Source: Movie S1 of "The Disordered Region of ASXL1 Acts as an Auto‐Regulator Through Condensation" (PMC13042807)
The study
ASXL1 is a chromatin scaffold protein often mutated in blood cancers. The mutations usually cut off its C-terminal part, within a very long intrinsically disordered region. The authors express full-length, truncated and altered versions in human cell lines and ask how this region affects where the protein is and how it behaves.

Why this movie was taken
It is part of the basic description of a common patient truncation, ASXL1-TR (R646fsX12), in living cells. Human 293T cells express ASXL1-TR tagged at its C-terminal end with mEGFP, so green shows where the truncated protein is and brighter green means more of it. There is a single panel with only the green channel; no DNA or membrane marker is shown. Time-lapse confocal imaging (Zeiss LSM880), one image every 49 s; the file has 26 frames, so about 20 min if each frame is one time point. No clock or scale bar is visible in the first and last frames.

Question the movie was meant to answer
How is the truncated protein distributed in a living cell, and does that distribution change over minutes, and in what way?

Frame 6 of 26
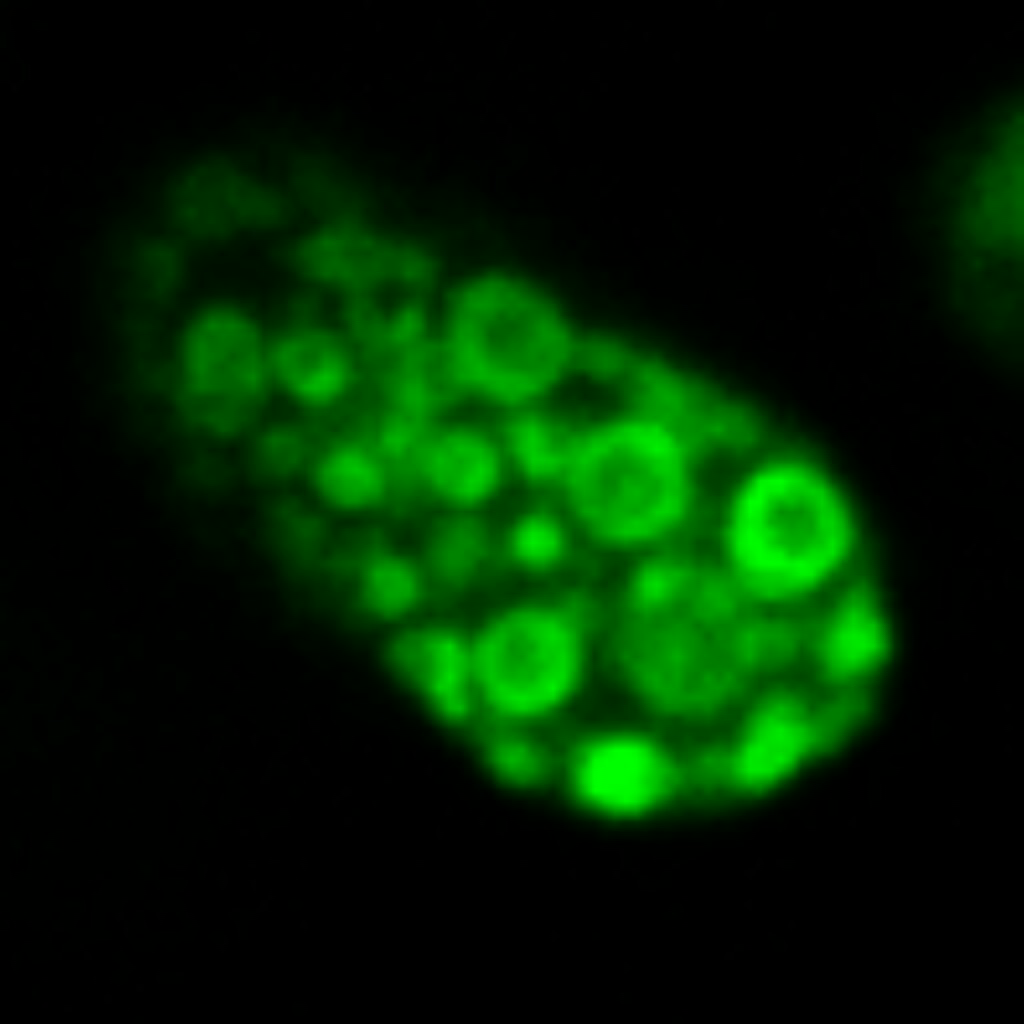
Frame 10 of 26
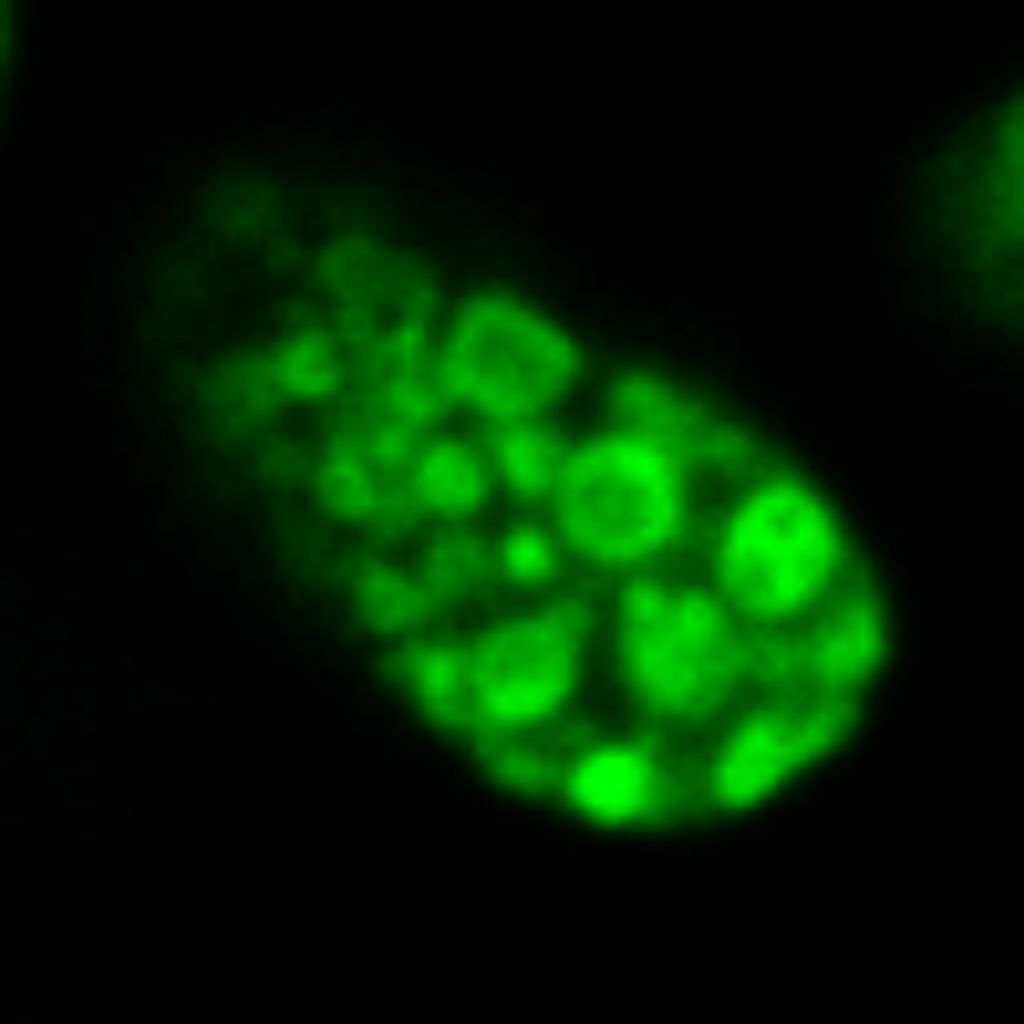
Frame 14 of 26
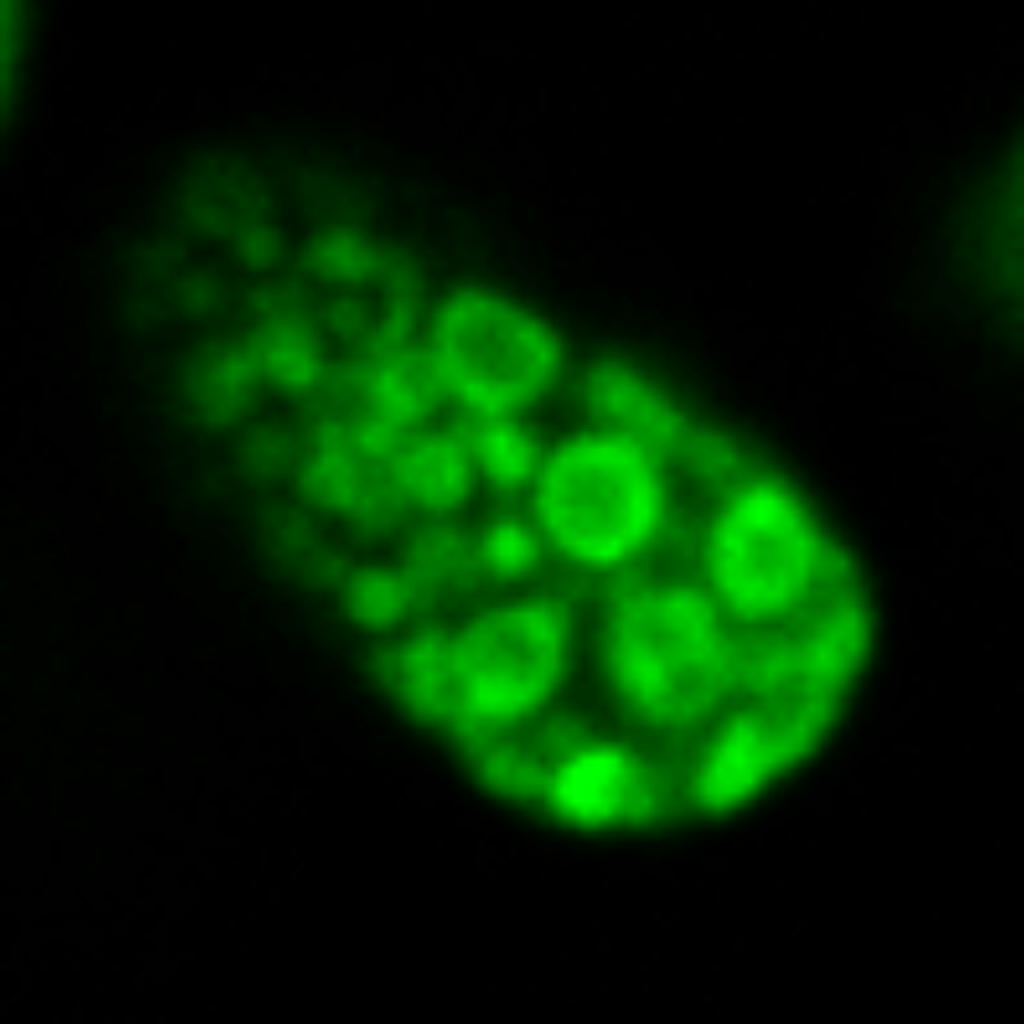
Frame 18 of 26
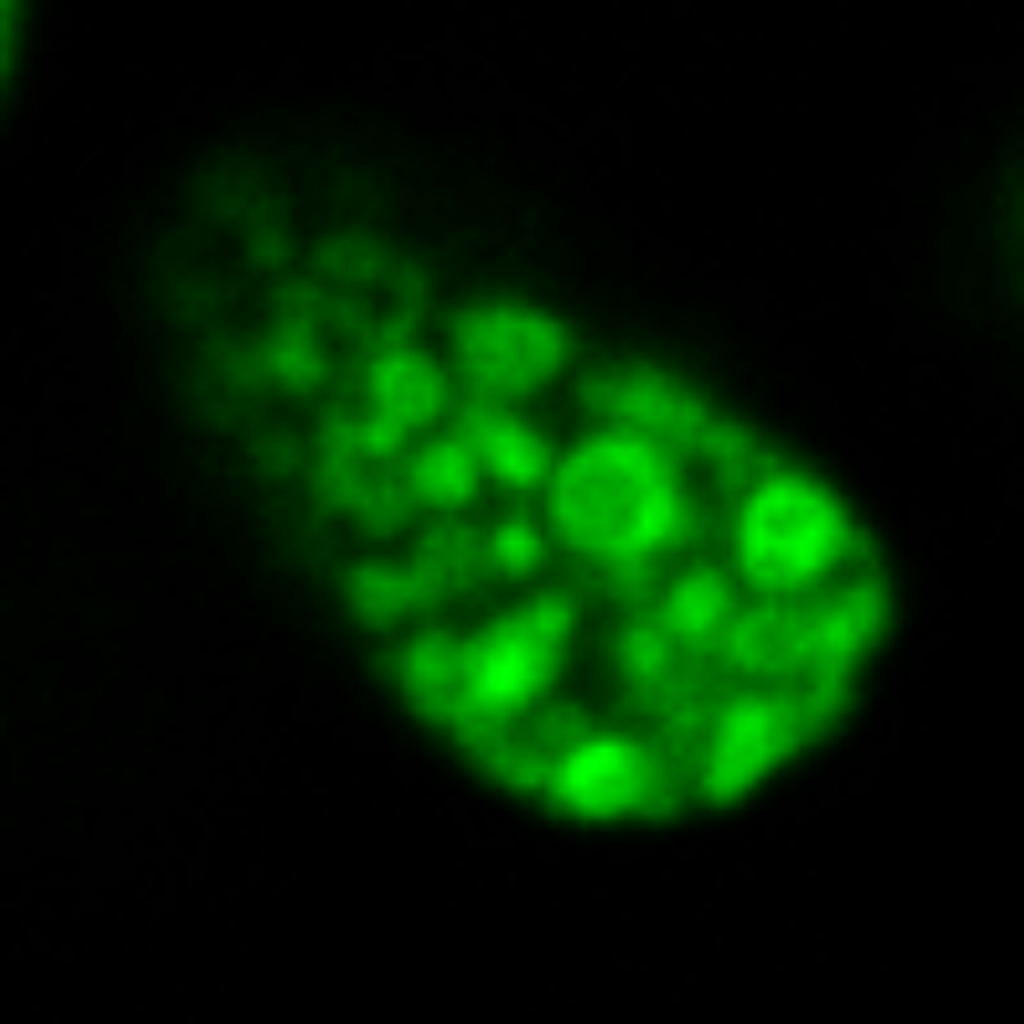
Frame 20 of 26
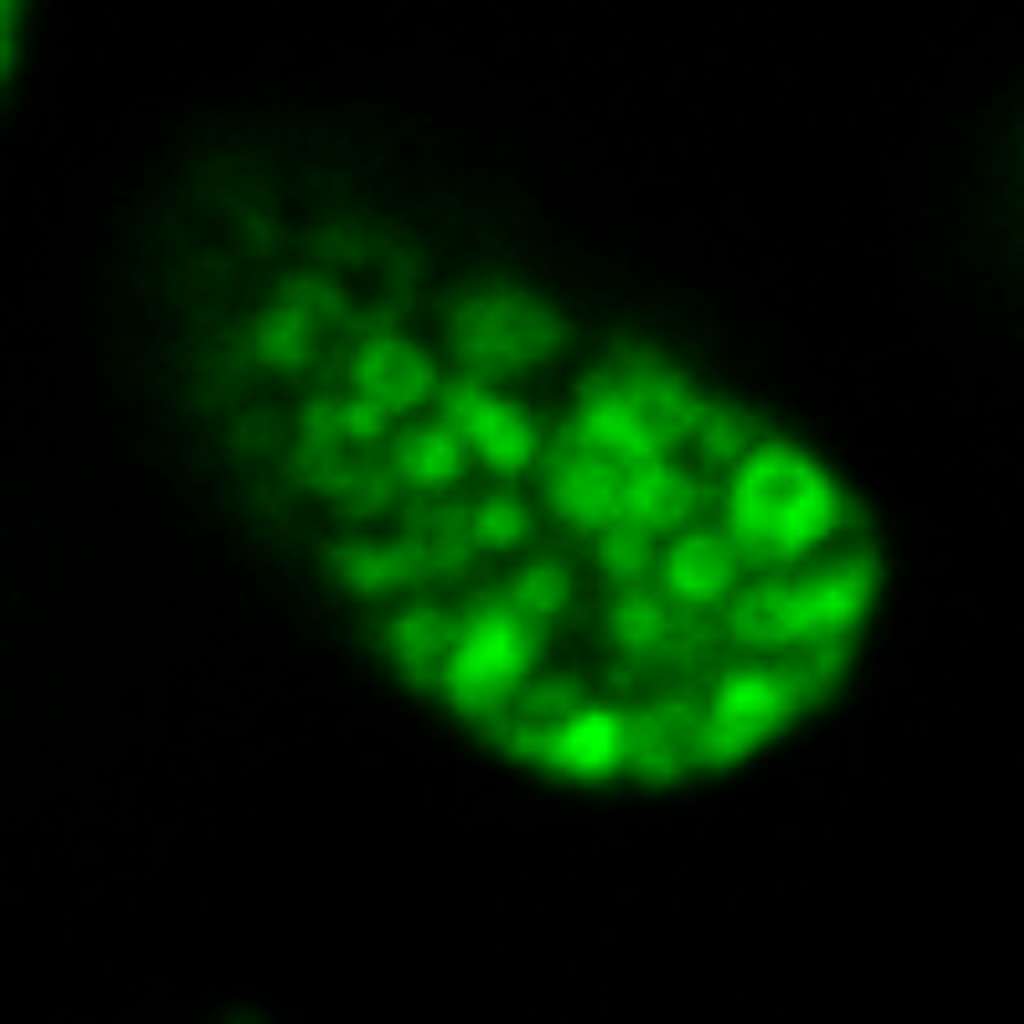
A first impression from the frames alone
One body repeatedly fills, forms small pockets, then returns to a single core. Seen: this body is a ring at frame 3, filled at 4 and a ring at 5-6. It is nearly filled at 7, has several shifting pockets at 8-11 and one large off-centre core at 12-14. It refills at 15-16, has several pockets at 17-18 and one core at 19-20. After fusion a core is clear at 23, indistinct at 24 and sharp and off-centre at 25-26. The repeated order (fill, small pockets, one pocket) looks like nucleation and coalescence of an excluded phase, possibly followed by its expulsion or dissolution. Inference: a passive two-phase droplet should coarsen once and stay that way, so repeated resets would suggest an actively driven or fluctuating composition, such as RNA, ATP-dependent chaperones or ubiquitin turnover. Rotation of an off-centre vacuole through the plane is the main alternative. The notes describe the individual steps but not a repeated sequence.

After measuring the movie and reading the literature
One droplet's pockets fade three times, cause mixed
In one droplet of truncated ASXL1 in one cell, paler pockets fade three times in 20 minutes; one fading comes with a shift of the imaged slice, one with a merger and one is unexplained, so an active cycle is not shown.

The tests that would settle this, z-stacks, more droplets and perturbation of energy or RNA, do not exist for these movies. What follows concerns one droplet in one cell.

Seen: the droplet at the broad edge of the nucleus is a ring at frames 3-6, nearly solid at 7, has a pale patch spreading from its lower edge to the centre at 9-14, little contrast at 15-17, one pocket at 18-20, and an off-centre core after it merges with a neighbour. Pocket depth dips three times: 0.36 to 0.17 at frame 7, 0.28 to 0.15 at frame 15, 0.28 to 0.16 at frame 23. Frame 4 is not filled, and the 'many small pockets, then one' order is not demonstrated: no frame has two enclosed pockets at modest prominence, though this count misses notches open to the edge. Frames 7-8 are partly clipped.

Cause, untested: one dip of three has a clear sign of a changed optical section. At frame 7 the nuclear section shrinks 5.8%, the droplet's outline 15-19%, and two of four neighbouring rings also fill. In a simulation with assumed size and blur, a fixed pale core behaves this way when the plane moves 0.6 um. Another dip is the merger. The middle dip fits neither: depth falls at frames 13-15 with no shrinking of the outline and little change in two neighbours.

Other measurements also count against sectioning alone. Nuclear area does not predict depth. Between frames 16 and 20 the outline shrinks while the pocket deepens. At frame 7 the droplet brightens while a neighbour dims. Some ordinary movement or mixing inside a liquid body is therefore likely; FRAP recovery takes tens of seconds, so the interior can be rebuilt between frames 49 s apart.

An active cycle is not supported. The sawtooth shape is suggestive over all frames (P = 0.006) but not without the early frames and the merger (P = 0.10), and was tested after seeing the data. In the FRAP movie none of three rings resets, but over only about 70 s.

The authors report fusion and fission (Fig. 1E) and note ring-like rims, with the caveat that sectioning contributes; they do not describe fading and return. The nearest opened paper shows true grow-and-burst vacuole cycles in enzyme-digested DNA droplets (PMC10275875). What remains new is small: one droplet's pocket contrast is lost and regained, once without an evident ordinary cause.

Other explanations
A. Passive liquid rearrangement within the body (an inclusion drifting, escaping or remixing; a neighbour merging in): about 33%. For: second dip without outline change; pale region drifting at f9-14; real merger at f21-23; FRAP recovery within tens of seconds (Fig. 1F). Against: the largest dip is partly shared with other bodies and with a smaller nuclear section. Untested: needs 3D.
B. Active or fluctuating composition driving repeated birth and loss of pockets: about 8%. For: sawtooth-like trace; the second dip is not explained by section or merger. Against: 1 droplet; only 1 of 3 dips lacks an ordinary associated event; asymmetry P = 0.10 without the merger; no periodicity. Untested: no perturbation or composition marker.
C. Noise or display effects as the whole explanation: about 4%. Clipping exaggerates f7-8, but depth changes of 0.1-0.2 exceed the S2 core/peak SD of about 0.03 (different index and microscope).

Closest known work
Nearest: PMC10275875 (opened, passages). DNA nanostar droplets with a restriction enzyme show cycles of vacuole appearance, growth (5-45 min) and bursting. Same: pale inclusions lost and regained. Differs: in vitro, enzyme-driven, much larger, full cycles seen directly. What is left as new here is only that one nuclear ASXL1-TR droplet loses and regains pocket contrast three times in one plane; a cycle is not shown.
PMC13042807 (source, opened): same movie; rings with sectioning caveat; no refilling.
PMC9908939 (opened, passages): trapped dilute droplets form and vanish reversibly under imposed temperature changes; RNA addition forms them in reconstituted stress granules. Differs: imposed change, in vitro.
PMC12688062 (opened, passages): TDP-43 shells with Hsp70 core in yeast fuse and keep a hollow core; no resets in the passages read.
PMC11465050 (opened, passages): hollow nuclear poly-PR condensates limited by RNA; poor FRAP recovery; no cycles in the passages read.
PMC6349932 (opened, passages): cycles of protein concentration in nuclear organelles; not pockets.

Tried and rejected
A check neighbour rows used coordinates offset by the sheet header; discarded and redone in a check. Centre/peak is a poor index for the target because its pockets are off-centre; interior depth was used. An 8-frame spacing (f7, f15, f23) was tested and not claimed (lag-8 autocorrelation 0.23). Nuclear area as a predictor of depth failed. The claim that all three dips coincide with an outline change or merger was withdrawn: it holds for 2 of 3. The label 'artefact' was withdrawn for the same reason: only 1 of 3 dips has a clear section change. No further test was run after this check: the neighbour comparison was already available, and 3D cannot be recovered.

